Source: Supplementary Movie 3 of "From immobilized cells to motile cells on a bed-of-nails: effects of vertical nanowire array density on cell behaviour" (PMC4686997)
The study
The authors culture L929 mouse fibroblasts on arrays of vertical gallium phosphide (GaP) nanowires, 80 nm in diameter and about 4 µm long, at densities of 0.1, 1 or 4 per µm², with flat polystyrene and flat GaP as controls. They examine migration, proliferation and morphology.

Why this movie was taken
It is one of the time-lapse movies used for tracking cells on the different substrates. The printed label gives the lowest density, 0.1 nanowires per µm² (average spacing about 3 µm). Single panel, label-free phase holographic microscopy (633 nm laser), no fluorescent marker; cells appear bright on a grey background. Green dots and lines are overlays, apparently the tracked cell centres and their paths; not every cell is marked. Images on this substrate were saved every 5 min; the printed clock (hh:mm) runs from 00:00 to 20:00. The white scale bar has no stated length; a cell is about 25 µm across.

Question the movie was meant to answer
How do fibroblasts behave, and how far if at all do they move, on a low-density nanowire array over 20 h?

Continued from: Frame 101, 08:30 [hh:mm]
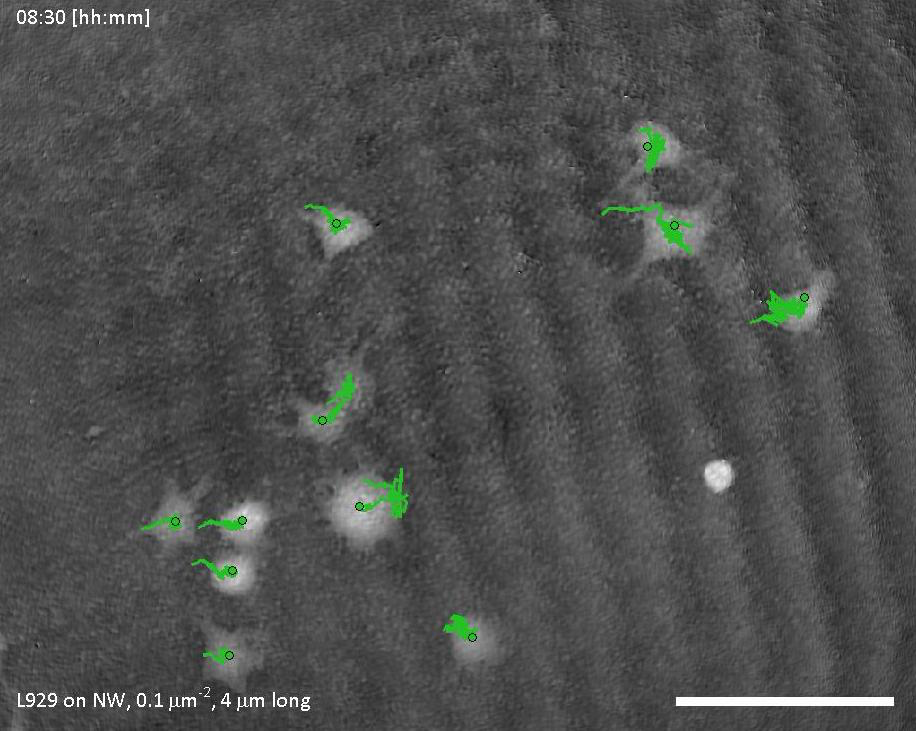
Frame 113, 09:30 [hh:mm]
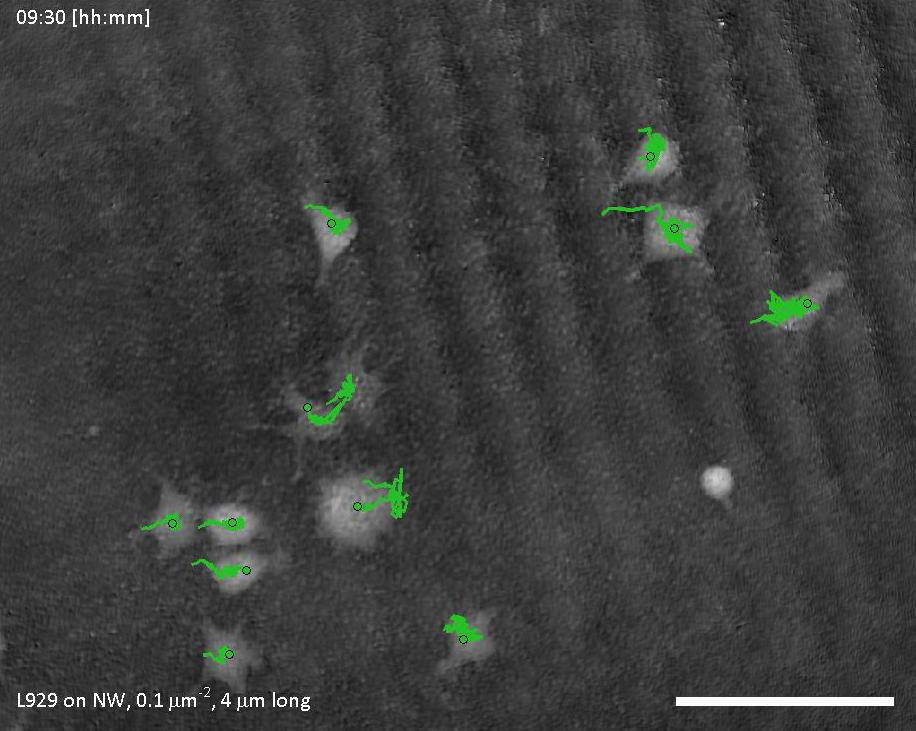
The fibroblasts are turning over their protrusions while their bodies remain nearly in place. The lower daughter changes most: within 20 minutes it sends out thin arms away from its sister, and by 09:30 they radiate in several directions. Its body follows only slightly, so the longer track mostly records spreading and jitter. Actin growth is probably building the arms, with opposing adhesions cancelling their pull.

The rightmost cell's outward arm is short or absent at 08:50, long at 09:00, lost again by 09:10–09:20 and back at 09:30. This fits repeated extension and failed anchoring in one favoured direction, although background fringes may hide a thin arm. The upper-left cell changes more steadily, replacing its sideways corner with a downward tail by 09:00 and keeping it.

The largest cell widens slightly but still has no clear front. The untracked cell stays round; a small point on its lower edge appears only at the end, too briefly to show attachment.

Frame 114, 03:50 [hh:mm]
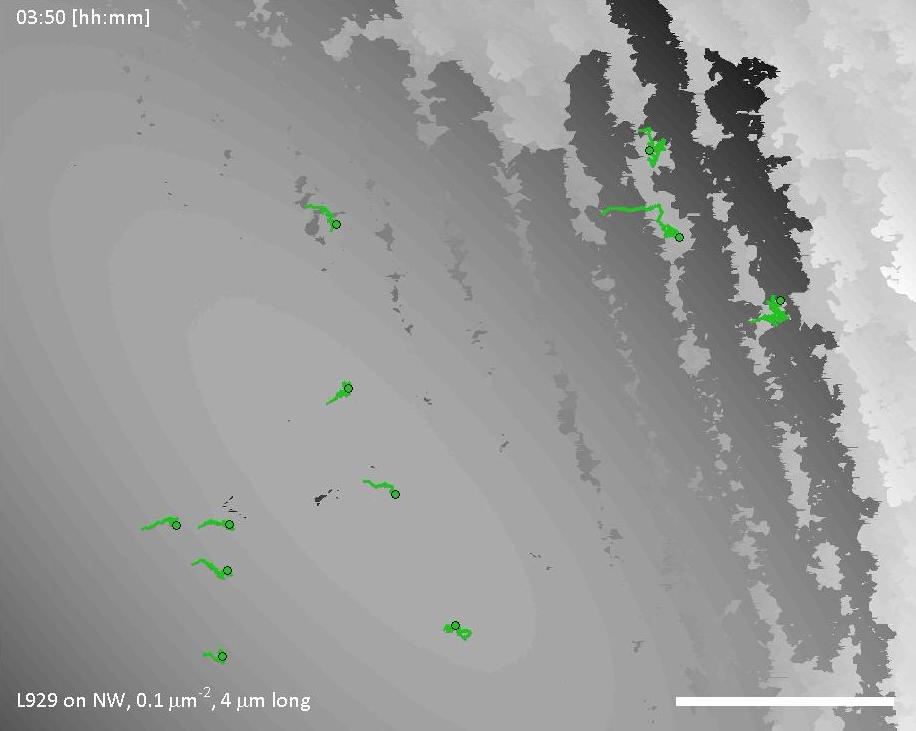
The printed clock and paths have returned to 03:50, but a phase error hides every cell body, and its jagged patches say nothing about cell outlines or the untracked cell. An intact image for 03:50 was shown earlier, so this may be the next image, about 09:35, carrying old labels. These fibroblasts have therefore not been seen to lose their daughters, arms or spread shapes.

In true order, eight of the eleven tracked centres end within a little over half a newly settled cell's diameter over the next 5 h 40 min, extending the earlier picture of adhesion and remodelling with little travel. The three larger shifts again belong to the future dividing cell, the largest cell and the rightmost cell. The first two paths are still short and lack the later detours, consistent with division and late spreading, rather than steady crawling, producing them.

The former traveller's centre already lies near the outer end of its path, toward its right-hand neighbour, but short of its later furthest point. This fits the intact images, in which its long process was already nearly meeting that neighbour by then: the protrusion led and the body followed only a little.

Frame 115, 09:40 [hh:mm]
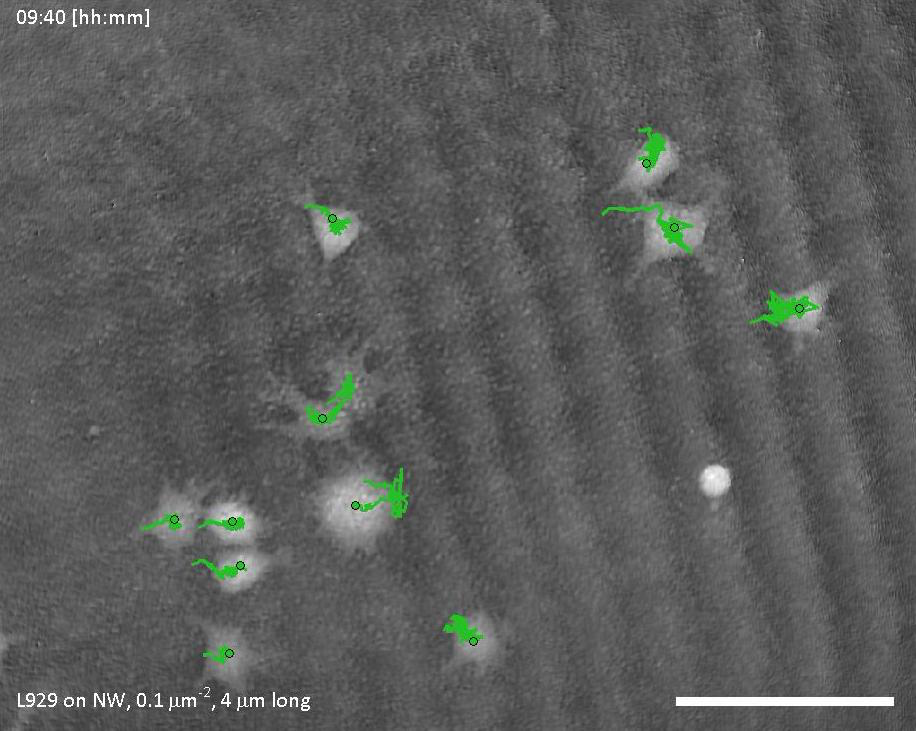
The fibroblasts remain anchored and keep redrawing their edges, ten minutes after 09:30. The rightmost cell's outward arm is again only a short corner, consistent with protrusions that extend but rarely hold, although background fringes could hide a thin arm. The former traveller is a broad, four-cornered sheet, probably held by opposing tension between corner adhesions. Its upper neighbour tapers into a tail aimed close to it, so neither cell is clearly repelled by the other. The daughters stay thin, with fine arms, and the largest cell still spreads as a fringed disc without a front.

Compared with 03:50, the lower right cell now joins the larger movers: its centre lies about half a cell diameter away. Most others barely shift, which argues against stage drift, but its path wanders, so this may be slow crawling, asymmetric spreading or both.

The untracked cell stays round. A faint spot remains just below its edge, perhaps a tether, bleb or debris, without evidence of spreading.

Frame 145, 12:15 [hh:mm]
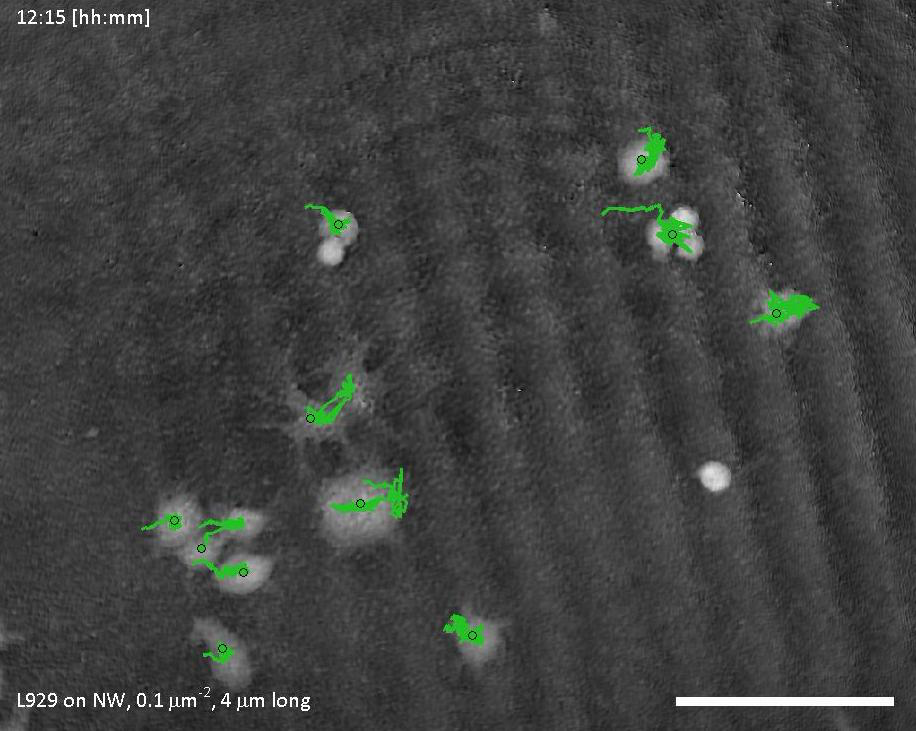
The fibroblasts have entered a burst of division, with three of the original tracked cells dividing within about two hours. The middle cell of the lower-left cluster is round and bright by 10:55, split by 11:20, and its daughters are thinning among their neighbours by 12:15. Its track follows one daughter, so the new segment records separation more than crawling. The upper-left cell and the former traveller give up their corners and round by 11:45, which fits mitotic loosening of adhesions and cortical stiffening. By 12:15 the first has two lobes of unequal size and brightness.

The former traveller has at least three lobes, suggesting multipolar division, or two daughters blebbing vigorously; spindles and chromosomes are not visible. Whether wires contribute cannot be told here.

The rightmost cell reaches outward around 10:30, then retreats about half a cell diameter, again cancelling its advance. The former traveller's upper neighbour loses its tail and rounds, perhaps before mitosis. The untracked cell neither spreads nor divides.

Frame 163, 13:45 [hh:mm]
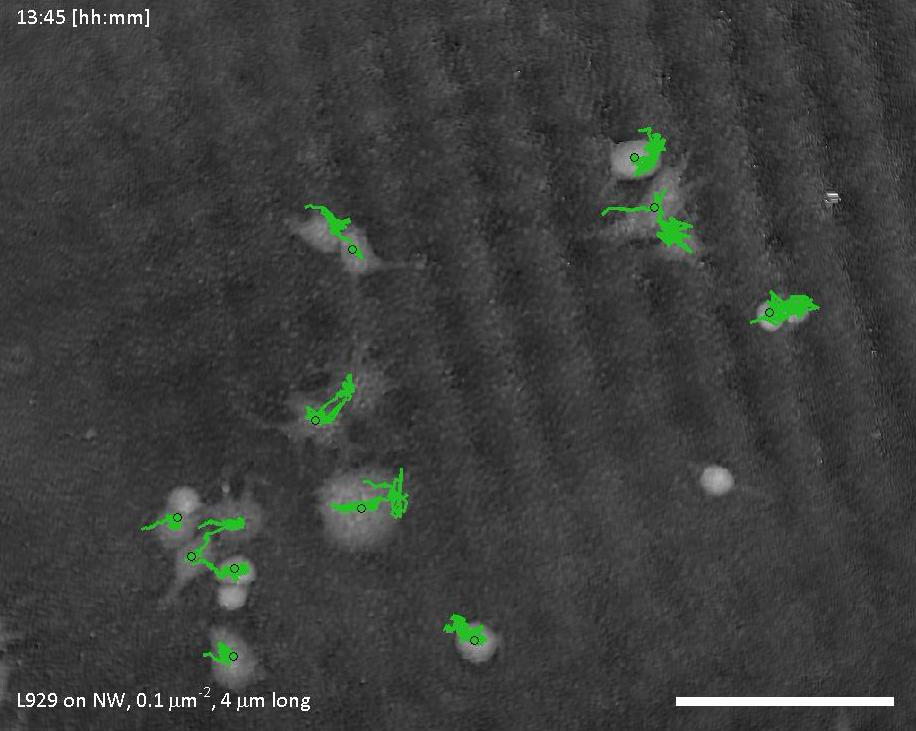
Division is now sweeping through this small group: three more tracked fibroblasts split within about 90 minutes, bringing the total to seven of the original eleven if the many-lobed former traveller is counted. The rightmost cell and two members of the lower-left cluster gather into bright, round bodies by about 13:00, and each is a joined or touching pair by 13:30. Similar cell-cycle timing after plating could explain the clustering, but the movie cannot separate that from chance.

The cells that divided first are already re-adhering. The former traveller's lobes settle by 12:35 into an upper and a lower body in line, which thin into one many-armed patch, and the upper-left daughters stretch into a chain with a long process. Two bodies favour two daughters that blebbed vigorously over a true multipolar division, though overlapping progeny cannot be counted and this cell line is known to attempt three- and four-way divisions on longer or denser GaP wires (PMC4282547). New path segments therefore mix separation and respreading with crawling.

The lower right cell is rounding, possibly for mitosis. The former traveller's upper neighbour turns angular without a furrow, weakening my mitosis reading. The largest cell remains a disc, and the untracked cell unspread.

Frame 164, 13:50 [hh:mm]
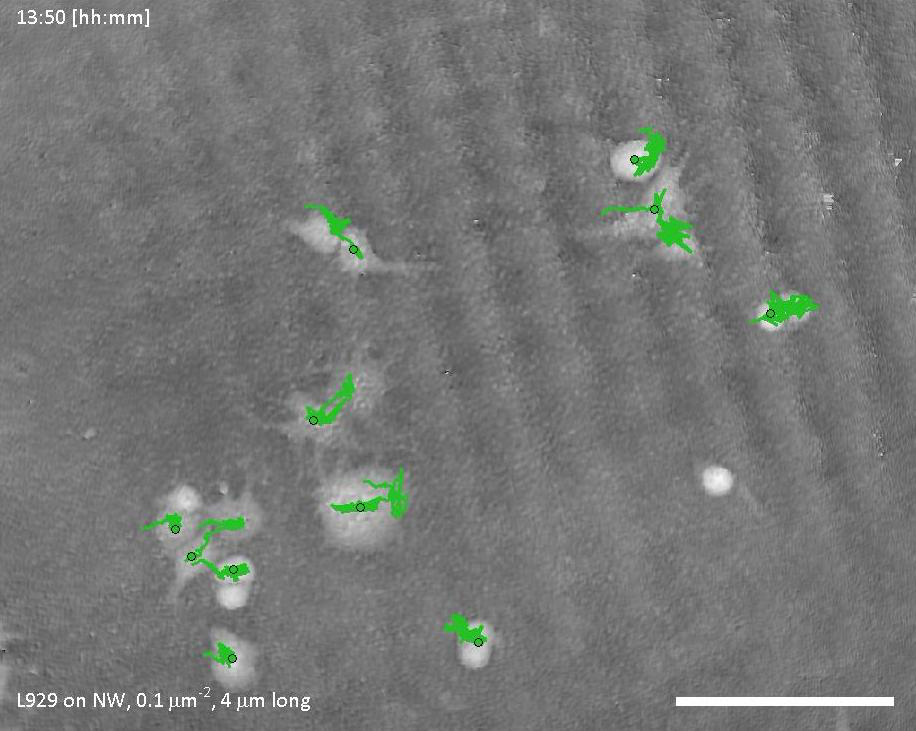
The fibroblasts are still working through division and recovery, and almost none of them travels in these five minutes. The whole image is brighter, so only shape can be compared. The lower right cell, nearly circular before, is now narrower and drawn out lengthwise. That would fit anaphase elongation, when spindle and cortex stretch a mitotic cell before the furrow closes, but no waist is visible, and a change of shape or tilt in a loosely held cell could look the same.

The former traveller's upper neighbour has lost its flattened edge and is smoothly round again. Its angularity at 13:45 was therefore brief, and mitotic rounding remains possible.

The rightmost pair and the lower pair in the cluster stay compact and touching, so their daughters have yet to respread. The cluster's upper-left centre jumps several micrometres while its bright lobe barely moves, so this is mostly tracking error. The earlier daughters keep their thin arms, the largest cell remains a disc, and the untracked cell is still round.

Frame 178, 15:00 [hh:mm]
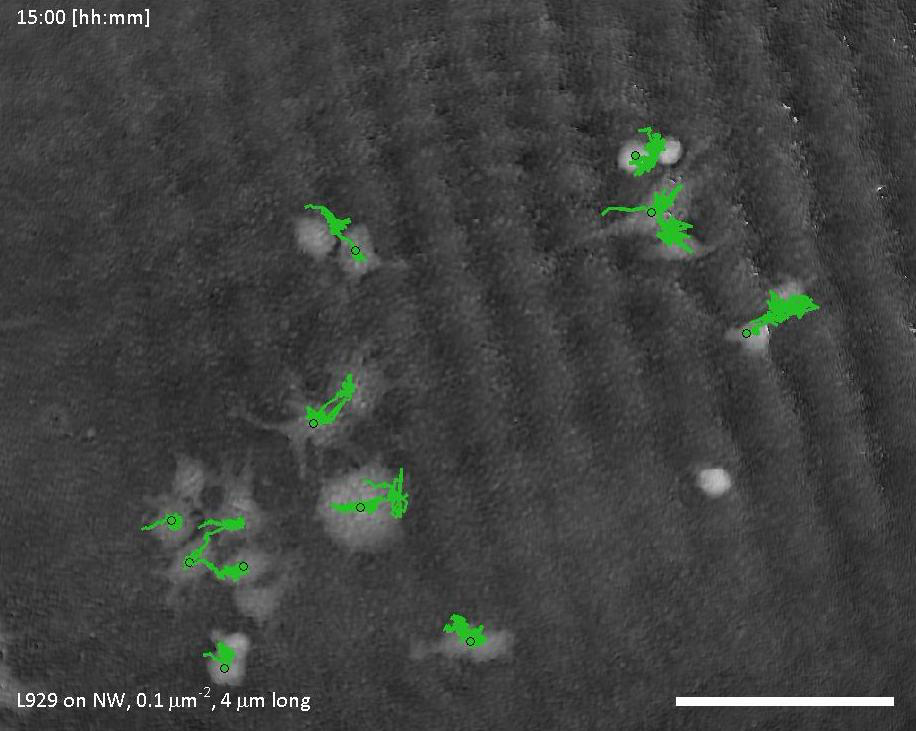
Division has now reached almost the whole founding group: three more tracked fibroblasts split, making ten of eleven if the lobed former traveller counts. The lower right cell shows two stacked lobes at 14:00, so its stretch at 13:50 probably was anaphase elongation. By 15:00 its progeny form one flat, sideways-drawn shape, with overlapping daughters hard to count. The former traveller's upper neighbour stays round through 14:35 and is two equal lobes by 14:50, so its rounding was mitotic after all. The lowest cell in the cluster compacts, then shows a smaller second lobe at 15:00, probably cytokinesis.

The rightmost daughters separate, the lower one moving roughly three-quarters of a cell diameter from its sister as both flatten. Actin protrusions probably pull them apart as they re-adhere, so this is respreading plus some crawling. The cluster's lower pair has thinned too.

The largest cell alone remains an undivided disc; a failed earlier mitosis could explain its size, but nuclei are not visible. The untracked cell is still round.

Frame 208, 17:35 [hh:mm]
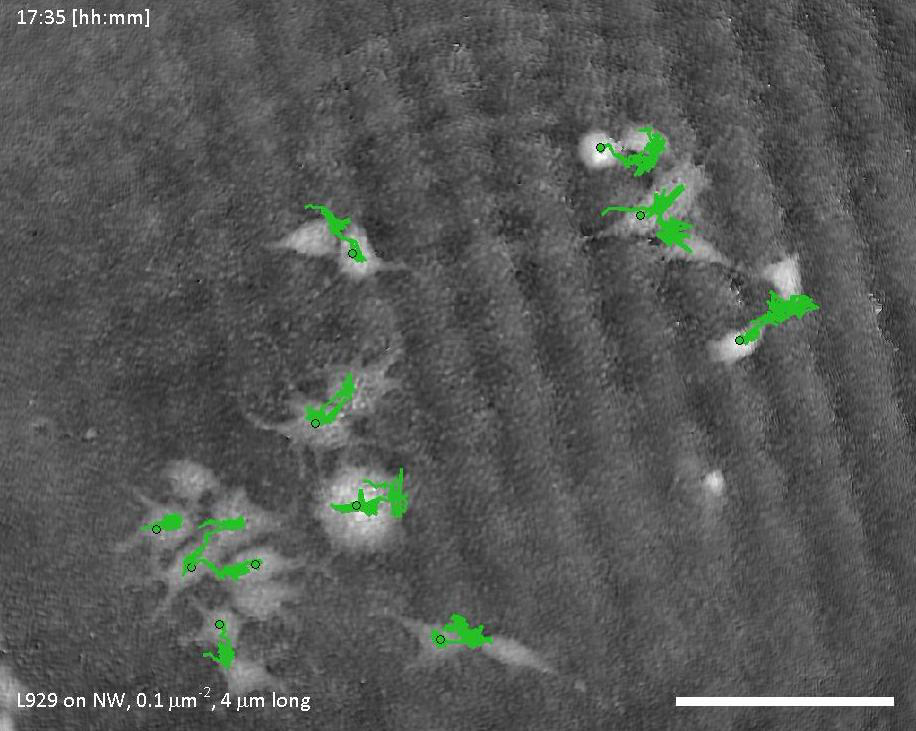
The fibroblasts have moved from division into recovery: no new furrow appears, and daughters re-adhere, polarise and draw apart at different rates. The lower right progeny resolve into two cells by about 16:05. One becomes a long spindle reaching away from its sister, as if actin protrusion and contractile tension share one axis. The lowest cluster cell's second lobe was indeed a daughter: both flatten by 15:50, when the track jumps between them rather than recording crawling. A further, unmarked cell spreads an edge into the field at the lower left corner.

The daughters above the former traveller stay round, and one shifts about a cell diameter away after 16:20, probably while weakly attached. The former traveller's steady tail now reaches close to the rightmost pair. That pair elongates with little net travel, and the largest cell remains an undivided disc.

The untracked cell finally changes: ragged from about 16:30, it gains a faint, lobed halo, and by 17:35 only a small core remains, with roughly half its earlier phase signal. Late spreading is possible, but this loss of optical thickness without a broad sheet favours blebbing, death and leakage.

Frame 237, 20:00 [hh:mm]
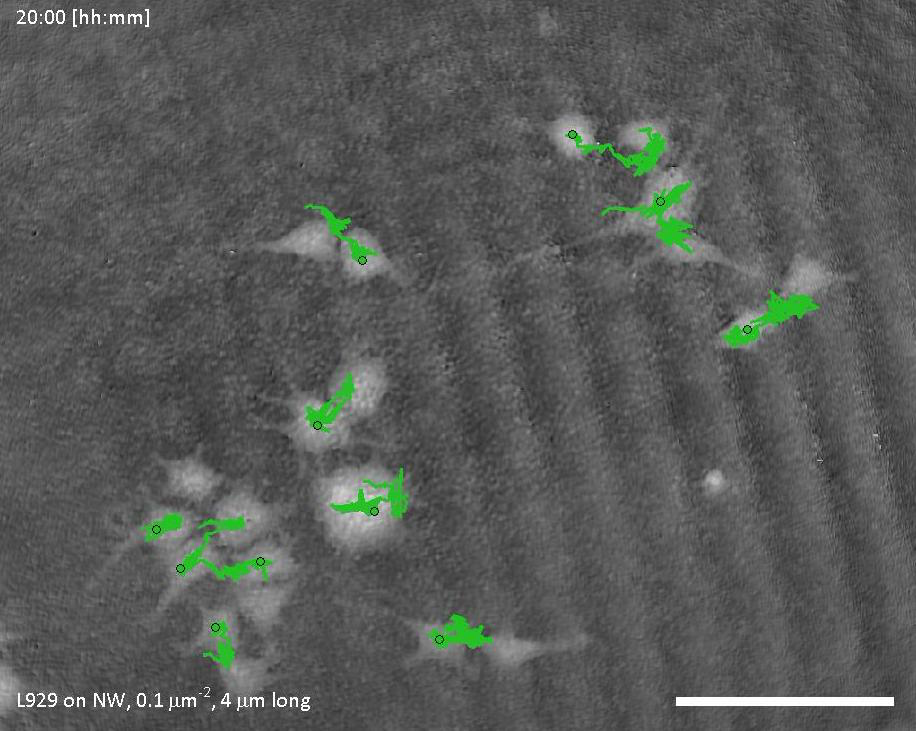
The fibroblasts finish as re-adhered daughters that keep exploring locally, with no new furrow in these last hours. The outer daughter above the former traveller moves most of a cell diameter farther from its sister, ending slightly broader and softer-edged, so it may be starting to spread while travelling, though it is still nearly round. The upper rightmost daughter bends sideways by 19:10, then settles in that direction behind a thin process, consistent with a protrusion that held. Its sister shortens and slips slightly back. The lower right spindle swings its tail sideways with little body movement.

The former traveller separates more clearly into an upper lobe and a lower tailed body, favouring two overlapping daughters; its track jumps between them. The largest cell remains an undivided disc. The untracked cell is a small, round remnant without a spreading sheet, further supporting death.

Over 20 hours, the tracked cells adhere, spread and mostly divide, yet end only about a quarter to just under two and a half starting cell diameters from where they began, with a median of about one. Without the controls, this confinement cannot be attributed to the wires.

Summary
L929 fibroblasts begin compact (00:00), then probably attach through integrins. Actin protrusions explore while myosin tension pulls against adhesions, but these molecules are not visible here. Most cells are partly spread by 02:15 and angular by 04:45, repeatedly extending and retracting processes with little net travel. One stretches until it all but meets a neighbour (03:55), then recoils. The largest cell stays round, forms and loses a knob (05:20–05:35), and flattens only after 06:30.

Division interrupts this anchored state: cells round up, pinch in two and respread. One divides at about 06:30, and nine more between about 10:55 and 15:00, counting the many-lobed former traveller, whose progeny settle into two overlapping bodies. From 15:00 to 20:00 the daughters re-adhere, form tails and draw apart, with no new furrow. The largest cell remains a broad, undivided disc. The untracked cell never clearly spreads, turns ragged at about 16:30 and shrinks to a small remnant, probably dead.

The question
Partly answered. On this sparse array fibroblasts attach, spread, remodel and divide, but mostly move locally. Compared with 00:00, the tracked centres at 20:00 lie from about a quarter to just under two and a half starting cell diameters away, with a median of about one. The rightmost and lower right tracks end near their starts despite long, tangled paths, whereas the upper-left track ends farthest away. Early shared drift, jitter and switches between daughters distort these distances, so they are not pure crawling.

The companion movies caution against blaming the wires. Nine tracked cells on flat polystyrene end a median of 0.8 starting cell diameters away, although two go much farther (about four and seven), and ten at 1 wire per µm² about 1.1. On flat GaP, if its scale bar stands for the same length, the median is nearly three times that on the sparse array. The typical cell here is thus no less mobile than on polystyrene, but no long-distance traveller appears. With about ten cells in most of these movies and drift uncorrected, a wire effect is not established.

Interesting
1. Nine divisions fall within about four hours. Shared cell-cycle timing after plating could explain this; the clustering is clear, but its cause is uncertain and the sample small. FUCCI reporters on arrays and flat controls, after synchronised and unsynchronised plating, would test it.

2. The largest cell spreads hours late and is the only tracked founder without a visible division. It could be polyploid after failed mitosis, arrested, or simply slow. On GaP wires at 1 per µm², mostly 6.7 µm long, L929 cells often round up, abandon division and spread as one very large cell, and large multinuclear cells occur (PMC4282547). The shape history here resembles that, but polyploidy is only a guess. DNA and membrane labels would count nuclei and genomes; following it longer would test for arrest.

3. Several of the larger displacements accompany or follow division, such as the daughter leaving the cell above the former traveller after 16:20. Loosened adhesions may briefly free otherwise anchored cells. I am moderately confident of the association, less of the cause. Drift-corrected tracking of both daughters with a paxillin reporter, with and without mitotic block, would test whether division drives dispersal and whether wires alter it.

